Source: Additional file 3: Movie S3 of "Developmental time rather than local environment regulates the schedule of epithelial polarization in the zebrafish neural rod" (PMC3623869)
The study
The authors move cells between zebrafish embryos, including embryos 3 h apart in age, and ask what controls when neural cells polarize and how they divide as the solid neural rod becomes a tube with a central lumen.

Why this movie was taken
To follow cell division when cells of two ages lie side by side. Cells from a younger donor were transplanted at an early stage into the prospective hindbrain of an older host. Donor nuclei are red (histone H2B-RFP); host nuclei are green (H2B-GFP, in all host cells). Single-panel confocal view of the living hindbrain from the dorsal side. Circles drawn by the authors mark cells of interest. Frames are 5 min apart; 7 frames, so about 30 min. No clock or scale bar is stated, the exact age at filming is not given, and the midline is not labelled in the frames seen. Divisions are classed by the direction in which the daughters separate: across the midline, parallel to it, or oblique.

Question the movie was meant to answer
In what direction do the daughters of transplanted and neighbouring host cells separate when they divide?

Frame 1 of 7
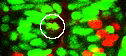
The zebrafish hindbrain starts as a solid neural rod, whose left and right progenitors meet at a midline where apical surfaces and then the lumen form. In other work, a progenitor dividing near this midline often sends one daughter across it, each inheriting mirror-image polarity; later, in the epithelial tube, daughters usually separate parallel to the midline and stay on one side. Mixing younger donor cells into an older host asks whether the timing of this behaviour belongs to the cell or is set by its surroundings.

The tissue already looks bilaterally organised: many interphase nuclei are elongated toward a nucleus-poor strip that is probably the midline. H2B-RFP donor nuclei cluster mainly on one side, among H2B-GFP host nuclei, with a few near the field's edge on the other.

The circled cell, just beside that strip, appears to be in mitosis: its chromatin is condensed into a ragged bar within a wide, nucleus-free cytoplasm, as expected of a rounded cell in prometaphase or metaphase. Its strong GFP signal suggests a host cell, though a yellowish tint leaves some doubt. The bar lies roughly perpendicular to the presumed midline, so the daughters would separate parallel to it, unless the spindle rotates before anaphase.

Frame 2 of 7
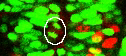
The circled cell has passed from metaphase into anaphase within one 5 min interval: its single chromatin bar is now two compact, matched masses with a clear gap between them. Separase has presumably cut the cohesin holding the sister chromatids, letting the spindle pull them apart. The sister sets lie mostly along the presumed midline, with a modest tilt, and both remain on the same side. This supports the orientation predicted from the metaphase plate, with no large spindle rotation, and resembles the divisions typical of the later epithelial tube. Cytokinesis cannot be judged from nuclear labels, and the cell's probable host identity still rests on its GFP signal.

Across the midline, an H2B-RFP donor nucleus now lies closer to the midline than the nearest donor nucleus did before, and its chromatin looks dimmer and patchy. If it is the same nucleus, it may be migrating apically and condensing for mitosis, as neuroepithelial nuclei do in G2, though a change of focal plane could contribute.

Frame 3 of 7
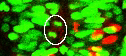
On the other side of the presumed midline, the H2B-RFP donor cell has very probably entered mitosis. Its patchy nucleus has been replaced, closer to the midline, by a small, ragged chromatin bar, which supports the earlier guess of apical migration and condensation. Within 5 min the nuclear envelope has probably broken down and spindle microtubules have begun gathering the chromosomes, as in prometaphase or early metaphase. The bar lies roughly parallel to the midline, so a spindle at right angles to it would separate the daughters across the midline, unlike the neighbouring circled cell. This is only a prediction, because the plate is still irregular and spindles can rotate before anaphase.

The circled, probable host cell is in late anaphase or early telophase: its sister chromatin masses have moved slightly farther apart with the same modest tilt. The small gain suggests that most chromosome separation came earlier. Both sets remain on one side, consistent with a largely midline-parallel division.

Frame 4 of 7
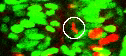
The donor cell is tightening its chromosomes into a metaphase plate. The H2B-RFP bar, ragged with a side projection 5 min ago, is now longer and narrower, as expected when kinetochore microtubules draw stray chromosomes to the spindle equator. No sister sets have separated, so the spindle checkpoint is probably still holding anaphase back. The plate was almost parallel to the presumed midline and now slants roughly 20-30° from it, partly because its outer end bends away. The prediction is still a division mainly across the midline, but somewhat oblique, and the spindle may be rocking before anaphase.

Across the midline, the probable host daughters appear to be leaving mitosis: their nuclei are larger and more elongated toward the midline, suggesting chromatin decondensation and nuclear reassembly. They now lie at little more than half their previous separation, probably because the anaphase spindle has disassembled and the daughters are settling back among their neighbours. Both nuclei have also shifted slightly away from the midline, so this division did not place a daughter across it.

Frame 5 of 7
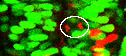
The donor cell has entered anaphase, and its spindle is separating the sister chromatids across the tissue's left-right axis. The single H2B-RFP plate has become two similar masses, each still elongated roughly parallel to the presumed midline, on either side of the old plate position. The checkpoint was therefore satisfied within this 5 min interval, with no large spindle rotation; the axis lies within about 15-20° of perpendicular to the midline, too small a tilt to make the division clearly oblique. The inner set has reached the nucleus-poor strip while its sister lies farther out. This is the orientation of a midline-crossing division, but the inner daughter has not visibly reached the opposite side.

Across the strip, the probable host daughters have larger, rounder nuclei lying side by side, consistent with continued chromatin decondensation into interphase. The two neighbours divided within minutes of each other in different classes, one mainly across the midline and one mainly along it. Because both axes were tilted, the angle between them was about 55° rather than a right angle. Their shared surroundings did not impose one orientation here, but a single pair cannot show that age is the cause.

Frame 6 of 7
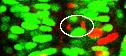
The donor cell is finishing anaphase, probably entering telophase, and its spindle axis still runs across the tissue, within about 15° of perpendicular to the presumed midline. The H2B-RFP sister sets are only slightly farther apart than 5 min ago, so most of the separation happened in the previous interval. They are still compact, with no clear sign of decondensation. Nearly all the gain comes from the outer set moving away from the midline, while the inner set stays at the near edge of the nucleus-poor strip. The inner daughter therefore has the orientation of a midline-crossing division but has not crossed. It may be held near the apical surface, or may cross later as the daughters reintegrate; the unlabelled midline and lack of a membrane marker leave this open.

On the other side, the probable host daughters now have smoother nuclei elongated toward the midline, like their interphase neighbours, consistent with return to interphase and recovery of a columnar shape. Both remain on their original side, and the more clearly separated one has withdrawn from the midline since it left mitosis, as expected if daughter nuclei move basally in early G1.

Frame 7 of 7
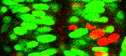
The donor daughters are leaving mitosis and moving apart. Both compact H2B-RFP masses have become larger and now stretch along the inner-outer axis instead of parallel to the midline. The chromatin is probably decondensing inside re-forming nuclear envelopes as each daughter regains the columnar shape of its neighbours. The outer nucleus is still irregular, so its reassembly looks incomplete.

The daughters remain separated across the tissue's left-right axis, confirming the spindle direction. The inner nucleus has not crossed: it has left the strip's edge, moving outward by about a third to half of its own length. Its sister has moved outward almost twice as far, so their separation has grown by nearly a fifth after chromosome segregation itself had slowed. This is probably the daughters pulling apart or their nuclei migrating basally. In the zebrafish retina, rapid basal nuclear movements tend to follow soon after apical division [PMC2791877], and the distinct probable host daughter also withdrew from the midline after mitosis. Crossing may still follow, but the movie ends with both on one side.

The younger donor thus divided in the crossing orientation while the probable older host divided largely parallel. This fits timing carried by the cell, though a single pair cannot establish it.

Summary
Hindbrain progenitors on both sides of a probable midline divide close to it, and spindle orientation decides whether the daughters separate along it or across the tissue's left-right axis. At 0 min a circled cell, probably host because of its strong H2B-GFP signal, was in metaphase. It entered anaphase by 5 min, with its sister chromatids separating mostly along the midline. Its daughters drew together by 15 min and had elongated interphase-like nuclei by 25 min, both on their original side; the more distinct nucleus had by then withdrawn from the midline.

An H2B-RFP donor cell on the opposite side probably condensed its chromatin as its nucleus approached the midline (5 min). It reached prometaphase or early metaphase by 10 min and formed a clearer, slightly slanted plate by 15 min. Anaphase followed by 20 min, within about 15-20° of perpendicular to the midline. By 30 min its daughters' chromatin was enlarging and elongating along the inner-outer axis, as nuclei probably reassembled, and both had moved outward while separating further. The two cells thus used different division classes within about 15 min, with axes about 55° apart because both were tilted, while most neighbours stayed in interphase.

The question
The donor daughters separated across the left-right axis, the orientation of a midline-crossing division (frames 5-7, predicted by the plate in frames 3-4). The neighbouring probable host daughters separated largely parallel to the midline, with a tilt of about 20° (frames 2-3, predicted in frame 1).

The movie answers clearly for spindle direction in this pair, but only partly overall. The inner donor daughter did not visibly cross, the midline is inferred from a nucleus-poor strip, and host identity is probable. The contrast fits division orientation following each cell's own age, but one pair cannot exclude local cues, chance or ordinary variation.

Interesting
1. The donor's inner chromatin set stayed at the strip while its sister moved out (frames 5-6), then its nucleus also retreated from the midline (frame 7). In the study's same-age transplants (Movie S2), medial daughters instead kept advancing toward the other side in the frames after division. An already organised host midline may block crossing, so orientation and crossing could be separable; a brief basal nuclear movement before later crossing is the main alternative. Confidence is low to moderate. Longer imaging with membrane and Pard3 or ZO-1 markers would test this, as would disrupting the host's apical junctions.

2. The probable host sister nuclei separated, then lay at little more than half that distance within 5 min (frames 3-4). Spindle disassembly, elastic recoil or crowding by neighbours could draw them back. The approach is fairly certain, its cause is not. Faster three-dimensional imaging of membranes and microtubules, with laser cuts between daughters, could distinguish these.

3. The donor nucleus probably moved toward the midline before dividing in this older host (frames 1-3), by about two-fifths of its starting distance by frame 3 or somewhat more. In the zebrafish retina, brief apical nuclear movements also precede mitosis [PMC2791877]. Younger cells may therefore use apical mitotic positioning while keeping a younger division orientation. Confidence is low, because focal change could mimic the movement. Tracking nuclei and centrosomes in volume, with same-age transplants as controls, would test it.

